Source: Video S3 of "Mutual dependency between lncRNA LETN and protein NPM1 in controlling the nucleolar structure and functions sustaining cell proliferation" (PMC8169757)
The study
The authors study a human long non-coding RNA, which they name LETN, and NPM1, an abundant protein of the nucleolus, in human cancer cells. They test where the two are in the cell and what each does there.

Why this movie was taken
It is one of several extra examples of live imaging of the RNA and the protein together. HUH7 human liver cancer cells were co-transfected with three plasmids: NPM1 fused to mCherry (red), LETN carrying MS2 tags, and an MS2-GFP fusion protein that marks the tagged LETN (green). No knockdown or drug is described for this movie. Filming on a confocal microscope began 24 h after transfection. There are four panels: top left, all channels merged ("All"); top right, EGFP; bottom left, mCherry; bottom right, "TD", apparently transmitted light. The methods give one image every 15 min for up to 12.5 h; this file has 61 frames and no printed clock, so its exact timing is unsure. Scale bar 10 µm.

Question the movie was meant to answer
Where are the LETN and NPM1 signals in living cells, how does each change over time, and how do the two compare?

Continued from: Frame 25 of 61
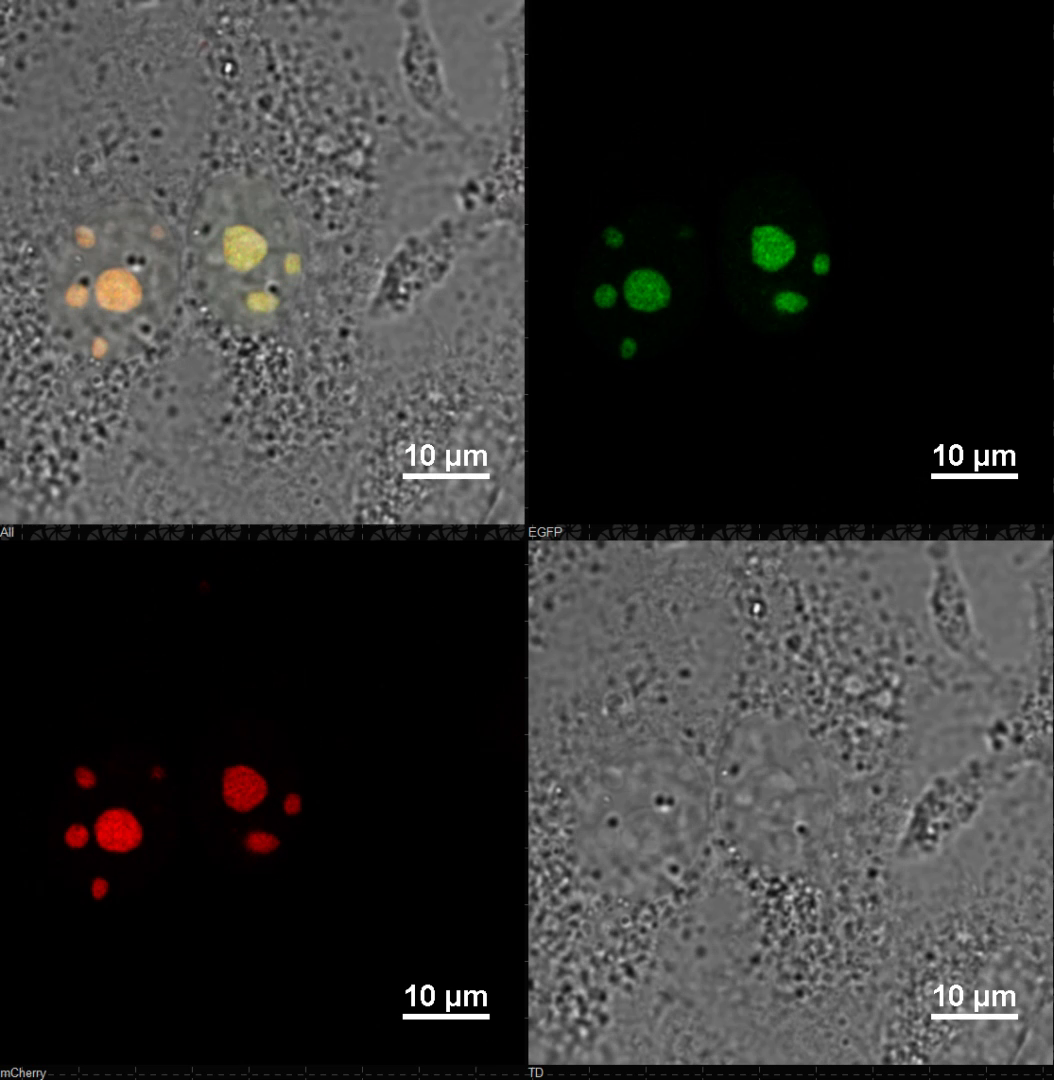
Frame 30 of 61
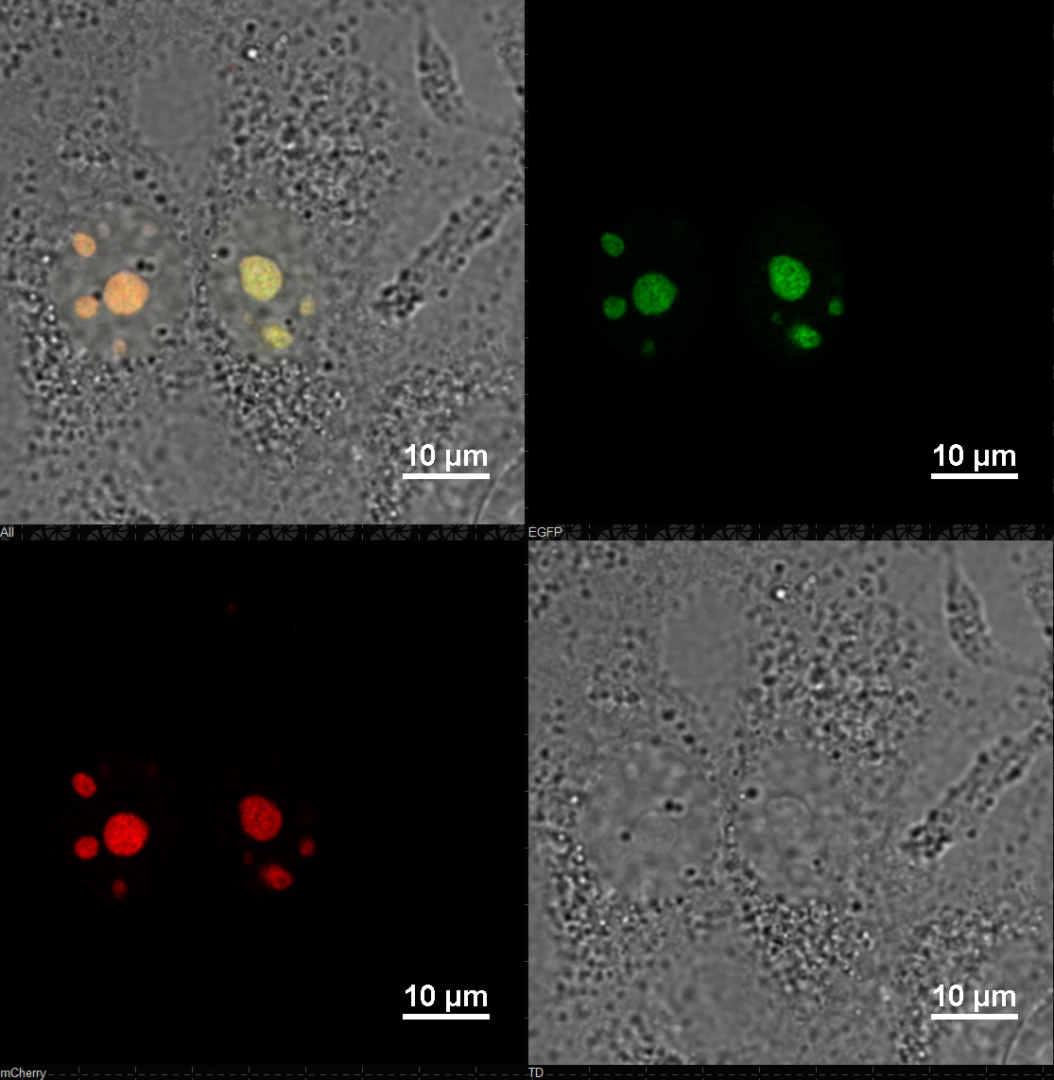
The LETN-richer nucleus now makes the larger move, travelling about 4 µm toward its lowest-nucleolus end and drawing level with its neighbour, which largely reverses their earlier sliding. The granules around it shift the same way, so this time the cell body probably moves with its nucleus. Granules gather in the seam, and the granule-free space above the nuclei reopens.

The NPM1-richer nucleus turns again, now the opposite way from its earlier swings: its small nucleoli move back about 10° around the large one, without fusing. The lowest dims while the upper outer one grows brighter, supporting continued tilt.

The other nucleus does not turn rigidly. Its side nucleolus swings about 13° relative to the large one, while the lowest barely swings, so tilt or local chromatin give may contribute. The small faint body beside the lowest nucleolus, lost near the start of this interval, brightens again in both signals at the same place; return to focus is likelier than budding. The fused nucleolus stays single but becomes oval again, about 5.4 by 4.4 µm, so its rounding is reversible or its section has tilted. LETN and NPM1 still share every nucleolus, although a faint cytoplasmic mCherry spot has no visible LETN, perhaps a lysosome.

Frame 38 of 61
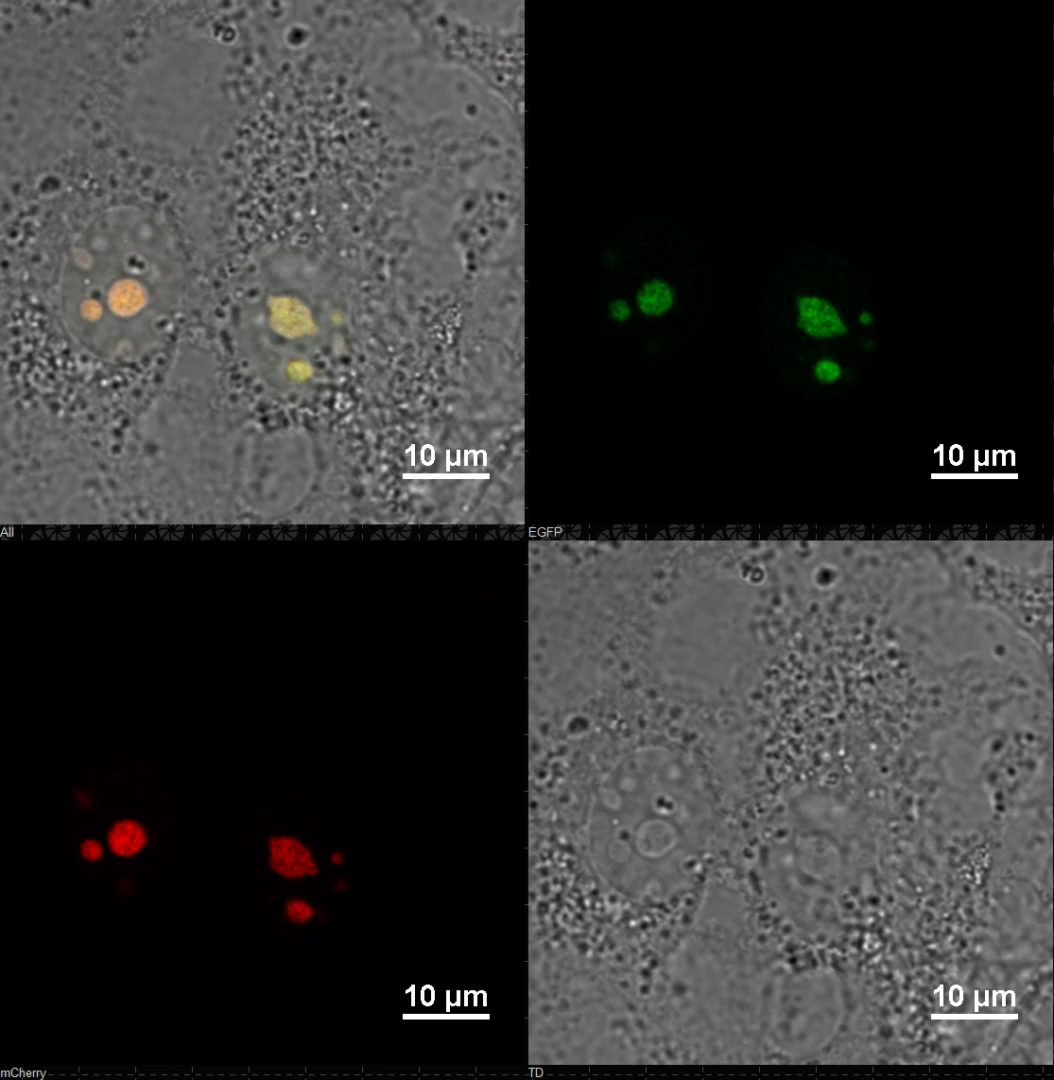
The fused nucleolus in the LETN-richer nucleus loses its roundness: it first turns angular, then grows a blunt point on the side away from the neighbouring nucleus, reaching about 5.7 by 4.2 µm. This happens while the nucleus makes most of its roughly 6 µm move away from its neighbour and toward its lowest-nucleolus end. Surface tension alone would not make a point, so chromatin attachments are probably pulling on it, although tilt could expose a hidden lobe. In other cells, chromatin anchored at the nucleolar surface keeps nucleoli irregular (PMC13144362). LETN and NPM1 fill the point alike.

The lowest nucleolus lengthens to almost 5 µm, with a rounded knob at its outer end, then looks compact one frame later. A dim patch of both signals still flickers where the knob was, so that lobe probably dropped out of focus rather than being drawn in.

At that nucleus's edge, the original side nucleolus fades in place while another small body brightens next to it, which fits tilt better than splitting.

The NPM1-richer nucleus ends almost where it began, but its section shrinks, its large nucleolus looks smaller, and its upper outer and lowest nucleoli fade in both signals. Transmitted light still shows bodies at these sites, favouring a new focal level over disassembly.

The compact granules below the LETN-richer nucleus disperse, and a granule-poor gap opens between the cells there.

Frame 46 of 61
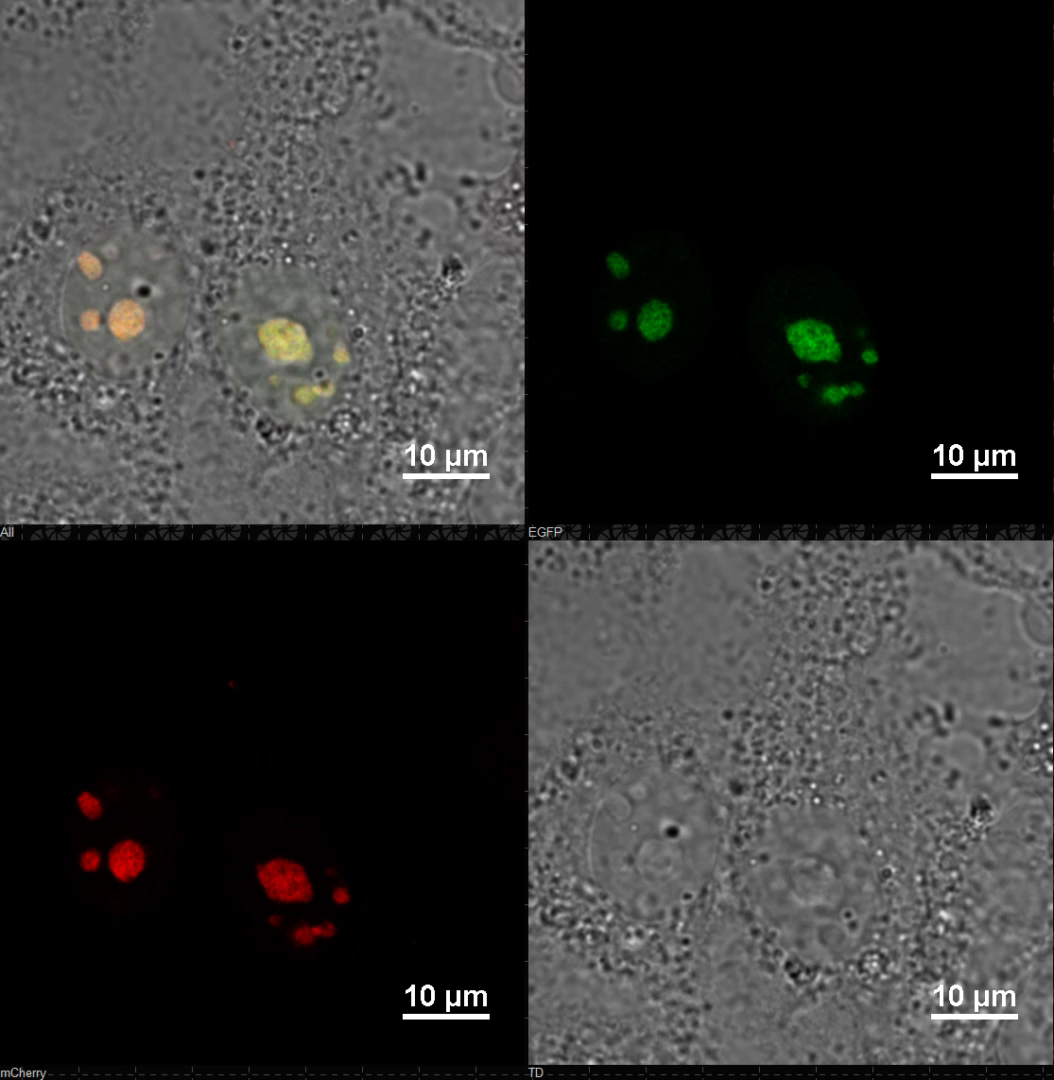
The lowest nucleolus of the LETN-richer nucleus now shows itself as a dumbbell about 5–6 µm long. A dim lobe beside the compact body brightens to full strength in one interval, at the end where a knob was visible before, so a lobe returning to focus explains this better than sudden outgrowth. The dumbbell is longer than the earlier stretched body, so it may also be extending. The waist persists for several frames, unlike the earlier fusion, whose neck filled quickly; chromatin may be holding the lobes apart, and neither fission nor a new fusion is established. LETN marks every lobe that NPM1 does. The faint small body nearby also returns in both signals. The fused nucleolus stretches further, to about 6.3 by 4 µm, then broadens and loses its sharpest point but stays an angular oval, so something still resists full rounding.

Both nuclei move about 2.5–3 µm the same way, and surrounding cells shift by roughly 2 µm with them, so drift or collective movement probably explains most of it. The small nucleoli of the NPM1-richer nucleus swing 15–20° around the large one, while its neighbour's swing roughly 10–15° the opposite way, probably through cytoskeletal forces. In the NPM1-richer nucleus, the faded upper outer nucleolus returns brightly in both signals, confirming loss of focus rather than disassembly. A cytoplasmic mCherry speck again lacks visible LETN.

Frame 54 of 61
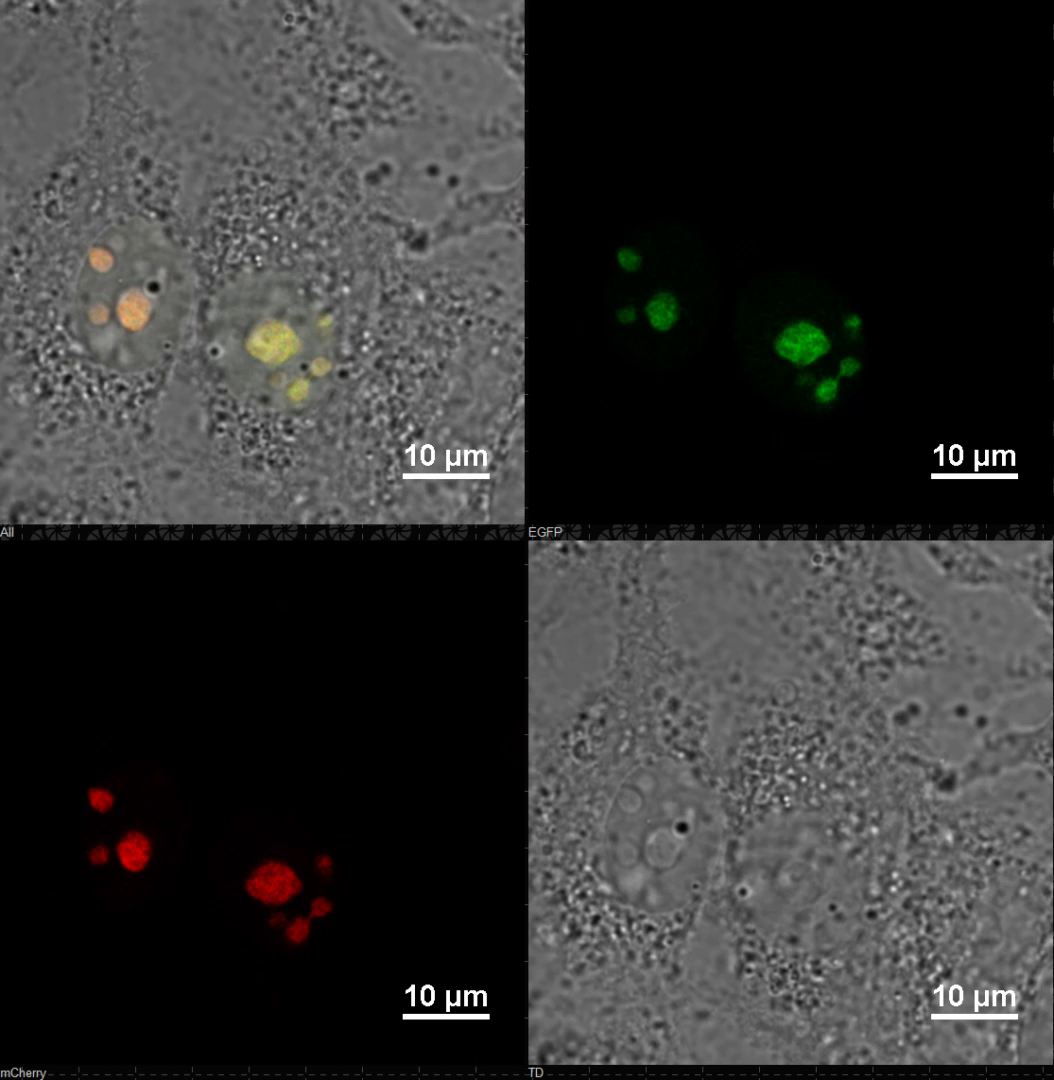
The LETN-richer nucleus draws out its dumbbell nucleolus: the lobe centres part from about 2.6 to 3.7 µm, and the neck thins gradually to a faint strand. Surface tension should pull linked lobes together, so chromatin attached to each lobe is probably pulling them apart. This favours stretching over a new fusion, but a tilted bridge or two abutting bodies could look alike, and complete fission is not shown. The outer lobe dims and then brightens again with its strand still visible, so focus shifts underneath the stretching. LETN remains in both lobes, and at least faintly in the strand, with NPM1.

The same nucleus turns by roughly 20°, carrying the fused nucleolus's long axis with it. The small nucleoli swing by unequal amounts, so tilt or local chromatin give probably contributes. The fused nucleolus remains an angular oval, still not fully rounded.

The NPM1-richer nucleus moves about 2 µm toward its lowest-nucleolus end and then back past its starting level, with little turning. Its lower outer nucleolus dims in both signals, probably through defocus. The LETN-richer cell gathers its granules above and below its nucleus, and a granule-poor wedge widens between the cells below the nuclei.

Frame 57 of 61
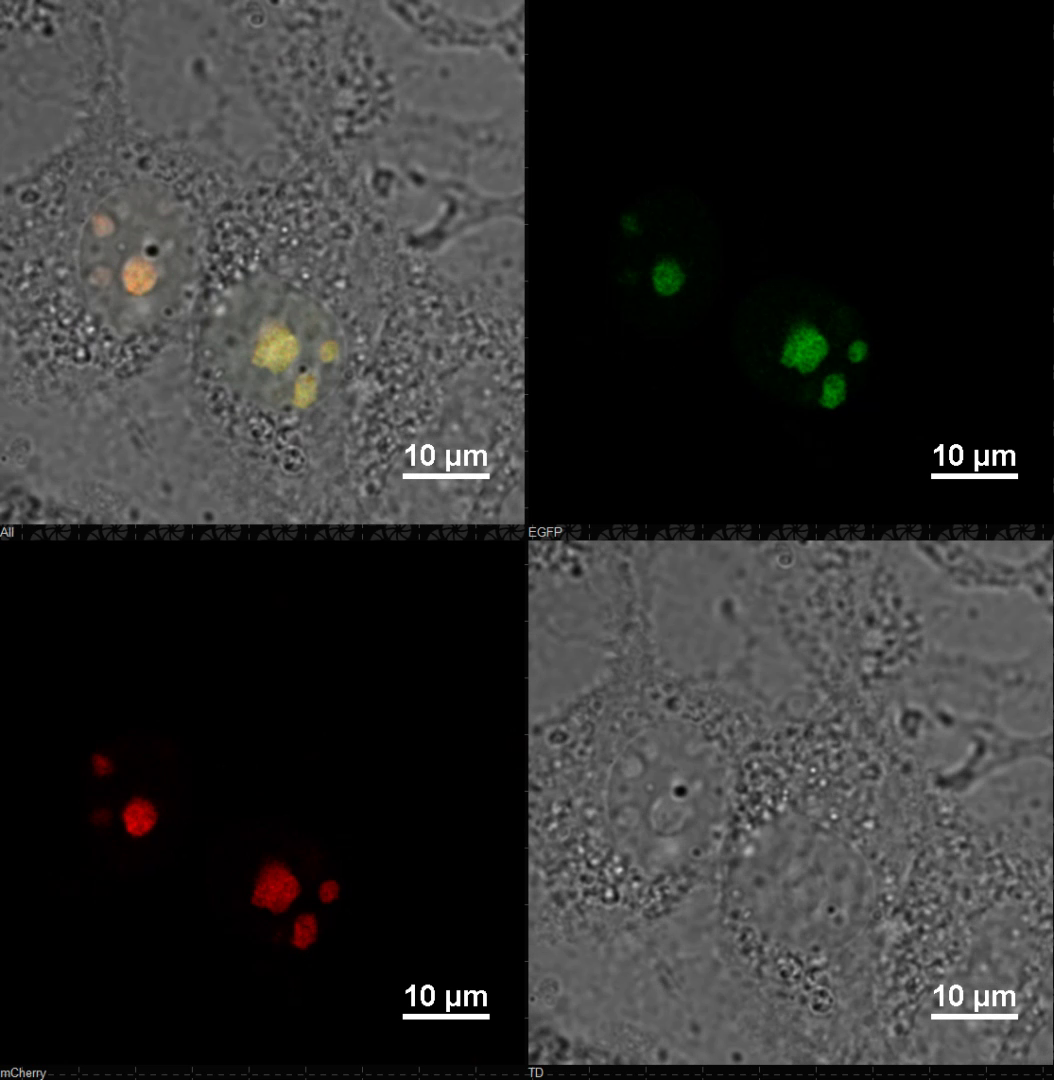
The dumbbell nucleolus in the LETN-richer nucleus appears to finish separating. Its lobe centres part from 3.7 to about 5.2 µm, the strand shrinks to a taper and then disappears, and a clear gap opens with LETN and NPM1 in both pieces. The upper lobe swings about 25° around the fused nucleolus, but the lowest only about 5°, so chromatin probably carries the lobes unequally and pulls them apart. Fission now looks likelier, yet a nearby side nucleolus and a faint small body fade meanwhile, so a thin link could persist out of focus. The lowest piece stays elongated. The fused nucleolus instead shortens to about 5.3 by 4.8 µm, mostly in the first interval, with little change in section area; it is nearly round again though its rim stays bumpy, so whatever stretched it has probably slackened.

The NPM1-richer nucleus moves almost 4 µm away from its lowest-nucleolus end, mostly in the first interval, with little turning and without its neighbour, so this is no field drift; cytoskeletal pull probably drives it. Its two small nucleoli then dim in both signals while the large one stays bright; transmitted light still shows the upper one, favouring defocus over disassembly.

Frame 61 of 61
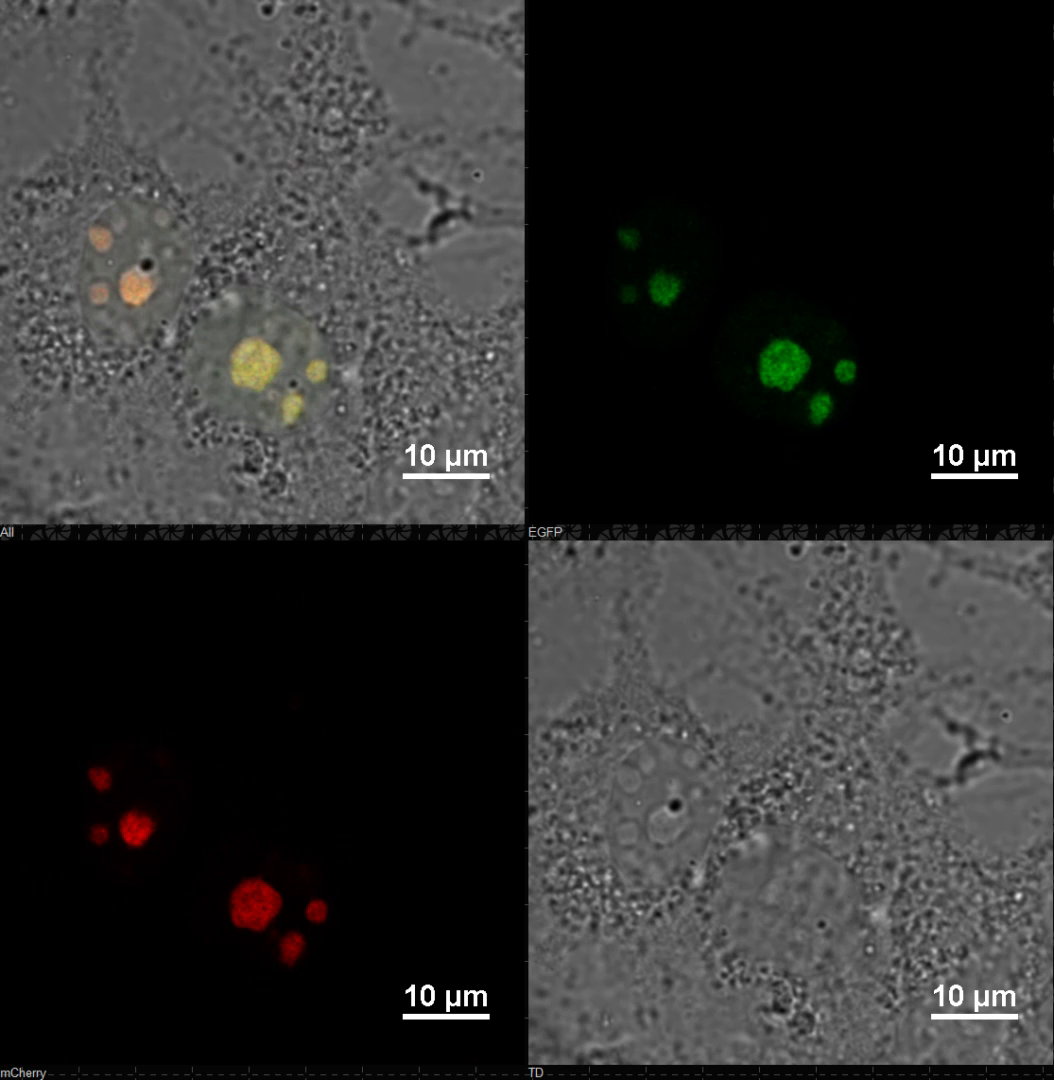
The separated nucleolar pieces in the LETN-richer nucleus neither rejoin nor part much further: their centres stay about 5 µm apart with a clear gap, which supports lasting separation, though a link out of focus remains possible. The lowest piece shrinks slightly to a tapered body, by tilt or by relaxing. The fused nucleolus, already nearly round, shows a section about a quarter larger, close to 5.9 by 5.5 µm, within an hour and without visibly taking in a neighbour. Rounding alone would not enlarge it this way, so a new section plane is the likeliest cause. The nucleus moves about 3 µm toward its lowest-nucleolus end and toward its neighbour, with little turning.

In the NPM1-richer nucleus, which moves about 1.4 µm the same way, the upper small nucleolus nearly vanishes, then both small ones return in both signals, confirming defocus.

From start to end, LETN and NPM1 share every clearly visible nucleolus through fusion, stretching and apparent splitting. This shows a common compartment, not which recruits the other, and free MS2-GFP is not excluded.

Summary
Nucleoli behave here as liquid-like RNA–protein condensates, fusing and partly rounding under surface tension while chromatin probably holds and pulls them. Times assume 15 min per frame. That gives 15 h in total, longer than the stated 12.5 h, so they are approximate.

At the start, LETN and NPM1 share the nucleoli of two neighbouring interphase nuclei. In the LETN-richer nucleus, two nucleoli touch by frame 13 (3 h), fuse by frame 17 (4 h), form a mild oval by frame 21 (5 h) and are roundest near frame 25 (6 h). The fused body then stretches, most strongly around frame 41 (10 h), and is nearly round again from frame 55 (13.5 h). The lowest nucleolus is elongated from the start, shows a clear dumbbell from frame 42 (10 h), stretches by frame 54 (13 h) and appears to split by frame 57 (14 h).

In the NPM1-richer nucleus, no fusion is visible; small nucleoli fade and return, mostly through tilt or defocus. Both nuclei turn back and forth and shift, probably under cytoskeletal forces, but part of their common movement is shared by the surrounding cells.

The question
The movie answers where the signals are clearly, and how they change partly. LETN and NPM1 concentrate in the same nucleoli throughout, with only a faint nucleoplasmic haze. They keep matching outlines through fusion (13–21), stretching (46–54) and apparent splitting (55–57), and no lag is resolved. Their relative brightness differs almost twofold between the two nuclei, yet each nucleus keeps its own ratio to within roughly 10–15%, so they share places but not one fixed ratio.

Focus drift and bleaching prevent reliable readings of amount. With overexpressed reporters, no MS2-GFP-only control and no perturbation, the movie cannot show direct binding, dependence or function. A recurring cytoplasmic mCherry speck lacks visible LETN.

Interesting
1. One nucleolus draws out as a dumbbell and apparently divides (frames 42–57), although surface tension should keep it whole. Chromatin attached to each lobe may pull it apart; in other cells, anchored chromatin keeps nucleoli irregular (PMC13144362). The outer lobe slips in and out of focus beforehand, so two long-abutting bodies are possible too. I am moderately confident of the stretching and less sure of true fission. Z-stacks with labelled ribosomal DNA, before and after loosening chromatin or disrupting actin, would test this.

2. The NPM1-richer nucleus's large nucleolus falls from about 5 µm across to about 4 µm or less and irregular (46–61). The nucleus's own section falls too, from about 230 to 146 µm², and a brief dip in the nucleolus around frames 16–19 had recovered, so a changed section or a shrinking, rounding nucleus may explain it. Losing material or reducing ribosome production is possible; my confidence in that is low. Volume measurements with nascent ribosomal RNA labelling would distinguish these.

3. Both signals spare small pockets inside nucleoli, including after fusion, and their fine texture inside the large nucleoli matches between the two signals. LETN may occupy the granular component and avoid fibrillar centres. I am fairly confident that shared pockets exist, less so of their identity. Super-resolution imaging of untagged LETN by RNA FISH, with UBF and fibrillarin, would test this.

